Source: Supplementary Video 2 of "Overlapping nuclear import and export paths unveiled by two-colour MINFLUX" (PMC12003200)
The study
The authors use 3D MINFLUX, a single-molecule localization method, in unfixed, digitonin-permeabilized human U2OS cells carrying NUP96-mEGFP. They first map nuclear pore complexes (NPCs), then track importin α (Imp α) labelled with the dye JF549 in a transport mix that supports both import and export.

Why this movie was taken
It replays one Imp α-JF549 track as a plot of localizations, not a raw camera image. Blue is a composite NPC scaffold averaged from many pores, from HMSiR dye on an anti-GFP nanobody bound to NUP96-mEGFP. Left: xy view, with track colour giving z on the central scale (100 nm blue to -100 nm red). Right: xz view of the same track in magenta, cytoplasm above and nucleoplasm below. Lines join successive localizations; a small dot marks a position. Total elapsed time 457 ms; no clock is printed. Scale bar 50 nm.

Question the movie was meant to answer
What path does a single Imp α molecule take relative to the pore scaffold, and how does it move along that path?

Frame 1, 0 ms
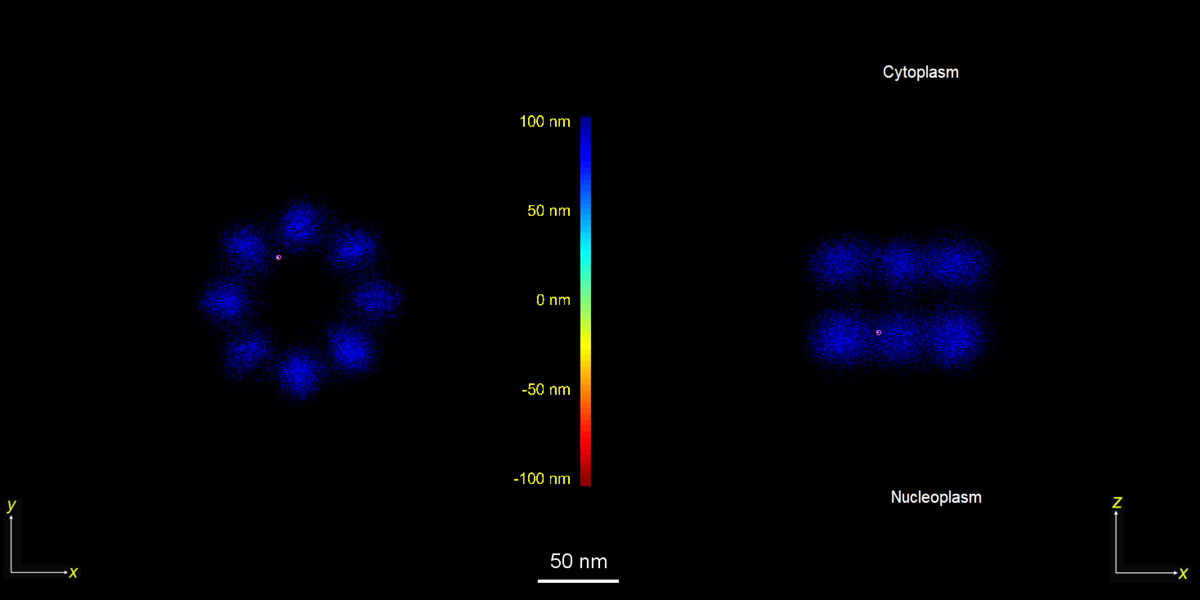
The nuclear pore complex is a channel through the nuclear envelope, built with eightfold symmetry. NUP96 belongs to the Y-complexes of its cytoplasmic and nucleoplasmic rings, so the averaged scaffold appears end-on as eight clusters roughly 50 nm from the axis and side-on as two layers about 45-50 nm apart. The dark centre is not empty: it is known to hold unlabelled, disordered FG-nucleoporins, which block large inert molecules but let transport receptors through by brief, multivalent contacts.

Imp α is an adaptor. In import it links NLS cargo to importin β, which binds the FG repeats; nuclear RanGTP then dismantles the complex, and CAS with RanGTP carries Imp α back out. Because the mix supports both directions and only Imp α is tagged, the label alone cannot say which complex it is in. The track will test whether it crosses, in which direction, and whether it uses the axis or the periphery.

At this first localization, Imp α is already inside the pore, about 30 nm off-axis, just inward of the scaffold, and roughly 20 nm to the nucleoplasmic side of the midplane, near the nucleoplasmic ring. It probably lies among peripheral FG repeats. One position gives no direction, and where it came from is unrecorded.

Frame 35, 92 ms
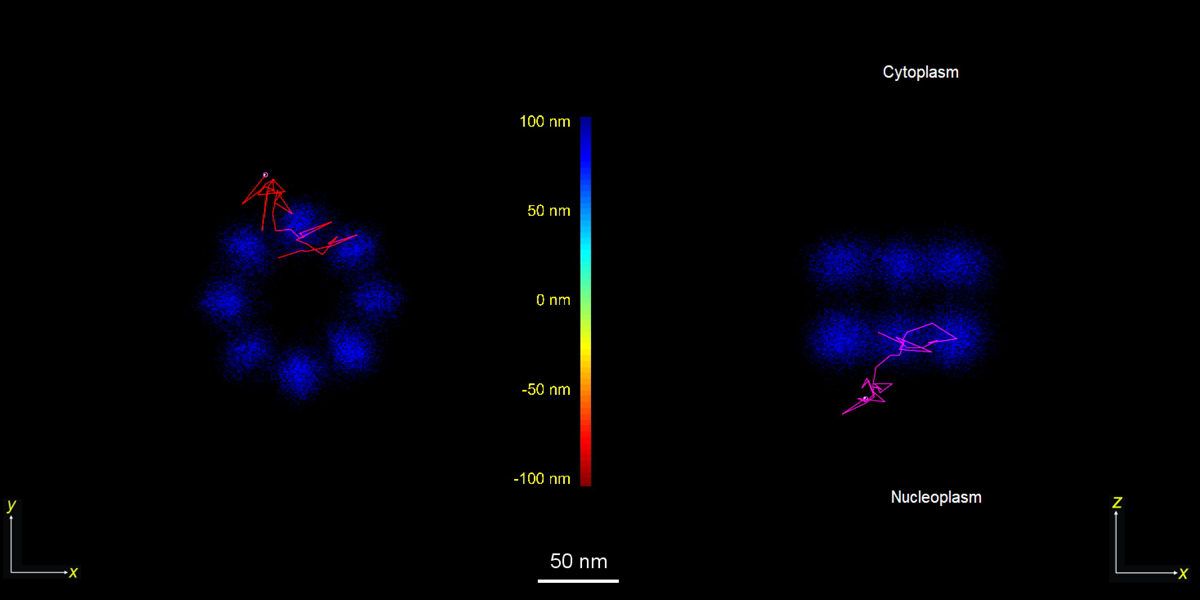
Imp α has moved along the nucleoplasmic face of the pore and then outward to its nuclear edge, without crossing the channel. It first wanders around the rim past neighbouring NUP96 clusters, staying about 15-30 nm on the nuclear side of the midplane. It then doubles back and descends to about 60 nm into the nuclear side, now some 80 nm off-axis and outside the ring in projection. There it moves back and forth within a few tens of nanometres.

A freely diffusing protein would typically travel micrometres in 92 ms, so Imp α is probably held by repeated short-lived binding. Possible partners are FG repeats near the ring, then NUP153 or NUP50 at the nuclear basket, where NUP50 is known to bind Imp α; none is labelled here. The reversals look like a random walk rather than directed motion. Net displacement into the nucleus fits late import, but a receptor probing the nuclear face or an abortive export would look the same.

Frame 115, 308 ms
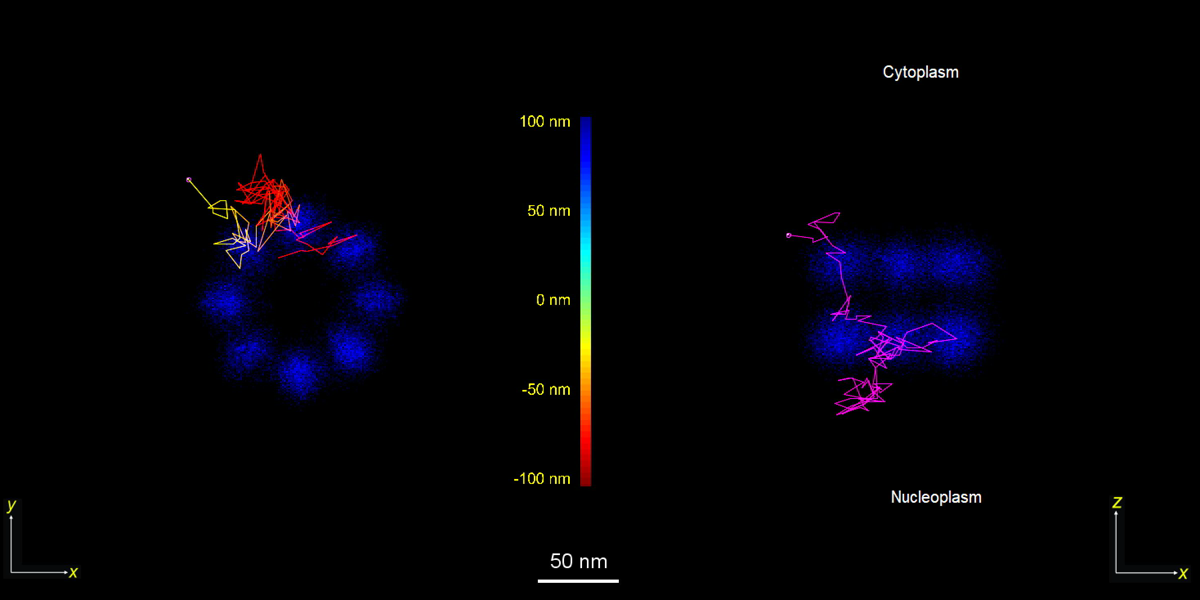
Imp α has now crossed the pore from nucleus to cytoplasm, so the direction is export, whichever partners carry it. It first lingers about 50-70 nm below the midplane, then longer, some 80 ms, around the nucleoplasmic ring. In permeabilized HeLa cells, Imp α and CAS are reported to join in the nuclear basket, apparently with NUP50 (PMC7891619), so these tangles may include loading for export. Imp α then shifts to the neighbouring NUP96 cluster and hovers just below the midplane, which it touches once before falling back. Near 265 ms it commits: three steps of ordinary length, 13-17 nm, line up and carry it to about 30 nm above the midplane within about 8 ms. After a local tangle at the cytoplasmic ring it ends about 40 nm above the midplane and 100 nm off-axis.

The passage runs about 43-57 nm from the axis, leaving the central channel unvisited. Peripheral FG repeats probably guide it and CAS-RanGTP probably carries it, though none is labelled. In other human cells the open channel is only about 28 nm in radius and the inner ring reaches about 52 nm (PMC8550940), so the plotted path may lie somewhat too far out. The slow phase may be waiting for loading or productive entry. The fast passage needs no push, since a random walk can line up three steps by chance.

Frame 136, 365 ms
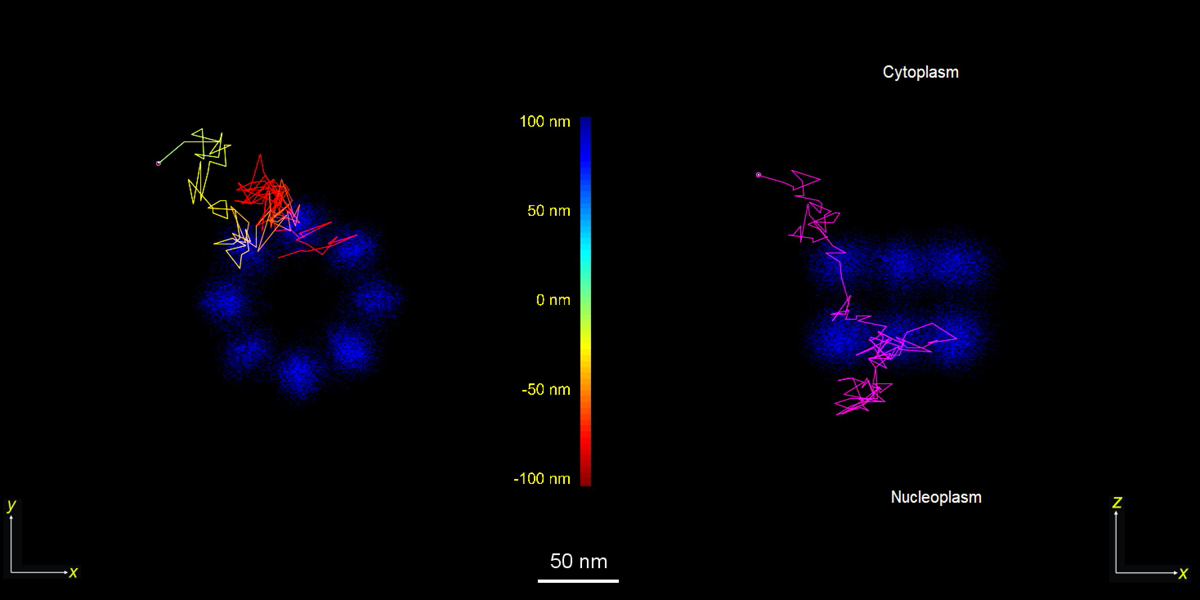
Imp α stays on the cytoplasmic side and moves farther from the pore, which supports a completed export passage. It does not diffuse freely away at once. It wanders about 40-65 nm above the midplane, makes a second local tangle about 65-80 nm above it, then takes a short outward run whose last step is about 20 nm. It ends nearly 80 nm above the midplane and about 120 nm off-axis, well outside the NUP96 ring. The height is read from the side view, because the colours of these tracks follow the order of localizations more closely than height.

A net shift of only about 45 nm in 57 ms, with frequent reversals, suggests that binding still restrains Imp α. Cytoplasmic filaments containing NUP358, or NUP214 FG repeats, could hold it, though the distance off-axis makes this uncertain. NUP358 and its bound RanGAP are known to promote RanGTP hydrolysis, which frees Imp α from CAS. The outward run might be the start of release, but it is too short to tell.

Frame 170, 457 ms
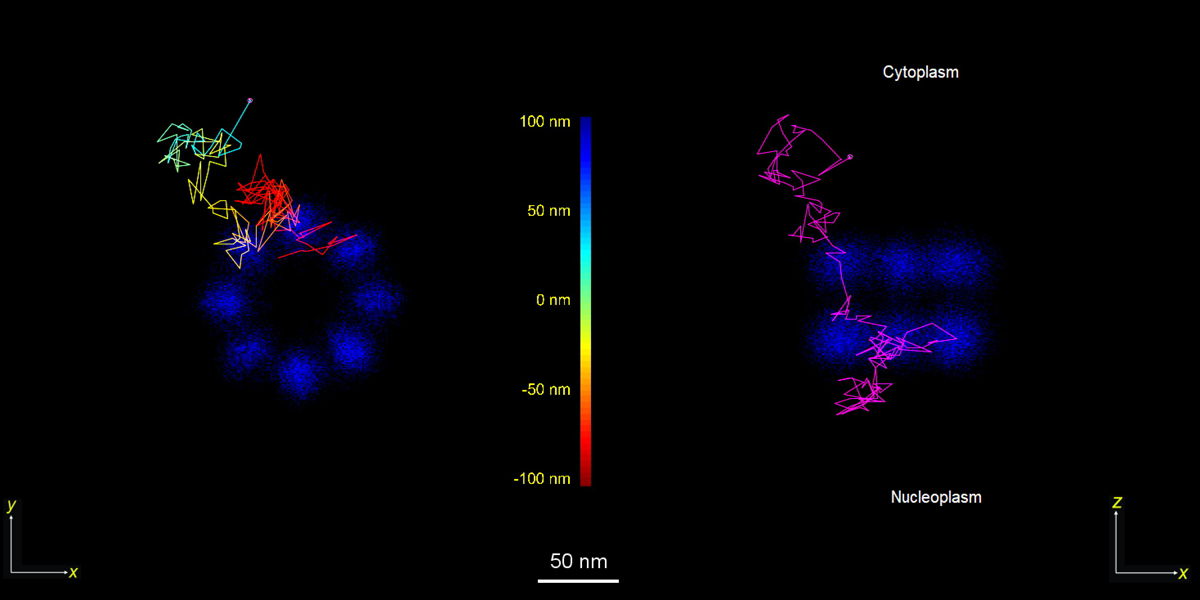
Imp α stays near the cytoplasmic face without re-entering the pore, so the export passage looks complete, but its final release is not seen. The outward run at 365 ms was not the start of escape, because Imp α then makes another local tangle 75-80 nm above the midplane, rises to about 115 nm and loops back to about 78 nm. A last step of about 40 nm, the longest of this interval, leaves it about 90 nm above the midplane and 130 nm off-axis. Its net shift is only about 70 nm in 92 ms, still far too slow for free diffusion.

Tethering by cytoplasmic filaments becomes harder to argue, since Imp α is now roughly 100 nm from the nearest NUP96 cluster, probably beyond their usual reach. Binding to nearby membrane or remaining cytoplasmic structures could also slow it. One long step does not show release, because the single step before a pause would look the same. So far, Imp α has lingered on both faces, with a brief peripheral crossing between.

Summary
The nuclear pore complex lets transport receptors pass by brief contacts with disordered FG-nucleoporins. Imp α brings NLS cargo in with importin β and is known to return with CAS and RanGTP. Here one Imp α starts inside the pore near the nucleoplasmic ring (0 ms), about 30 nm off-axis. It moves along the nuclear rim, then descends to about 60 nm on the nuclear side by 92 ms. It lingers there in a dense tangle, dwells again around the nucleoplasmic ring, shifts to a neighbouring NUP96 cluster, touches the midplane once and falls back, then crosses near 265 ms in three steps of ordinary length. By 308 ms it is on the cytoplasmic side. It rises in stages through local tangles, to nearly 80 nm above the midplane at 365 ms and about 90 nm at 457 ms, some 130 nm off-axis. The playback continues for 30 more localizations, in which Imp α tangles again and climbs to about 160 nm without moving much farther from the axis. If the stated 457 ms covers the whole track, the times given here run about 15% too long. CAS, Ran, cargo and the FG-nucleoporins are not labelled, so their roles are inferred.

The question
Imp α takes a peripheral export path. It searches the nuclear face, crosses near the NUP96 ring about 43-57 nm from the axis, and leaves on the same side of the pore without ever coming within about 30 nm of the axis. It moves as a restrained random walk: steps have a median of about 13 nm throughout, and the crossing is quick because three of them line up, not because they are longer. Over longer intervals its spread corresponds to an apparent diffusion coefficient near 0.01 µm²/s, far below free protein. Some of the back-and-forth is probably localization error, because successive steps tend to cancel. The movie answers this clearly for the path of this molecule, but only partly for mechanism and not for how general the path is. The 92 ms frame shows the nuclear search, 308 ms the completed crossing, and 365 and 457 ms the cytoplasmic lingering.

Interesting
First, Imp α crosses at roughly the radius of NUP96 itself. In other human cells the open channel is about 28 nm in radius and the inner ring extends to about 52 nm (PMC8550940), so scaffold or membrane would be expected there. Imp α may use a peripheral route, but misalignment, pore tilt or pore-to-pore variation could shift it outward. The track colours cannot settle its height: in the companion tracks they advance with the order of localizations more than with height, so the side view is the guide. Confidence is low to moderate; two-colour fiducials and each pore's own scaffold would test it.

Second, Imp α spends roughly 110 ms deep on the nuclear side and 80 ms around the nucleoplasmic ring before crossing in about 8 ms, so loading or productive entry may be the slow step of export. In the companion abortive export track Imp α also tangles at this ring but does not settle beyond the midplane, and in the companion import track it dwells at the cytoplasmic ring before a brief crossing. Confidence is moderate for this track and low in general. Dwell times across many tracks, with NUP50 or CAS depleted, would test it.

Third, Imp α remains slow 100 nm or more beyond the ring, perhaps bound to membrane or residual cytoplasmic structures. Confidence is low. Tracking with NUP358 depleted, or with an inert protein as control, would help.

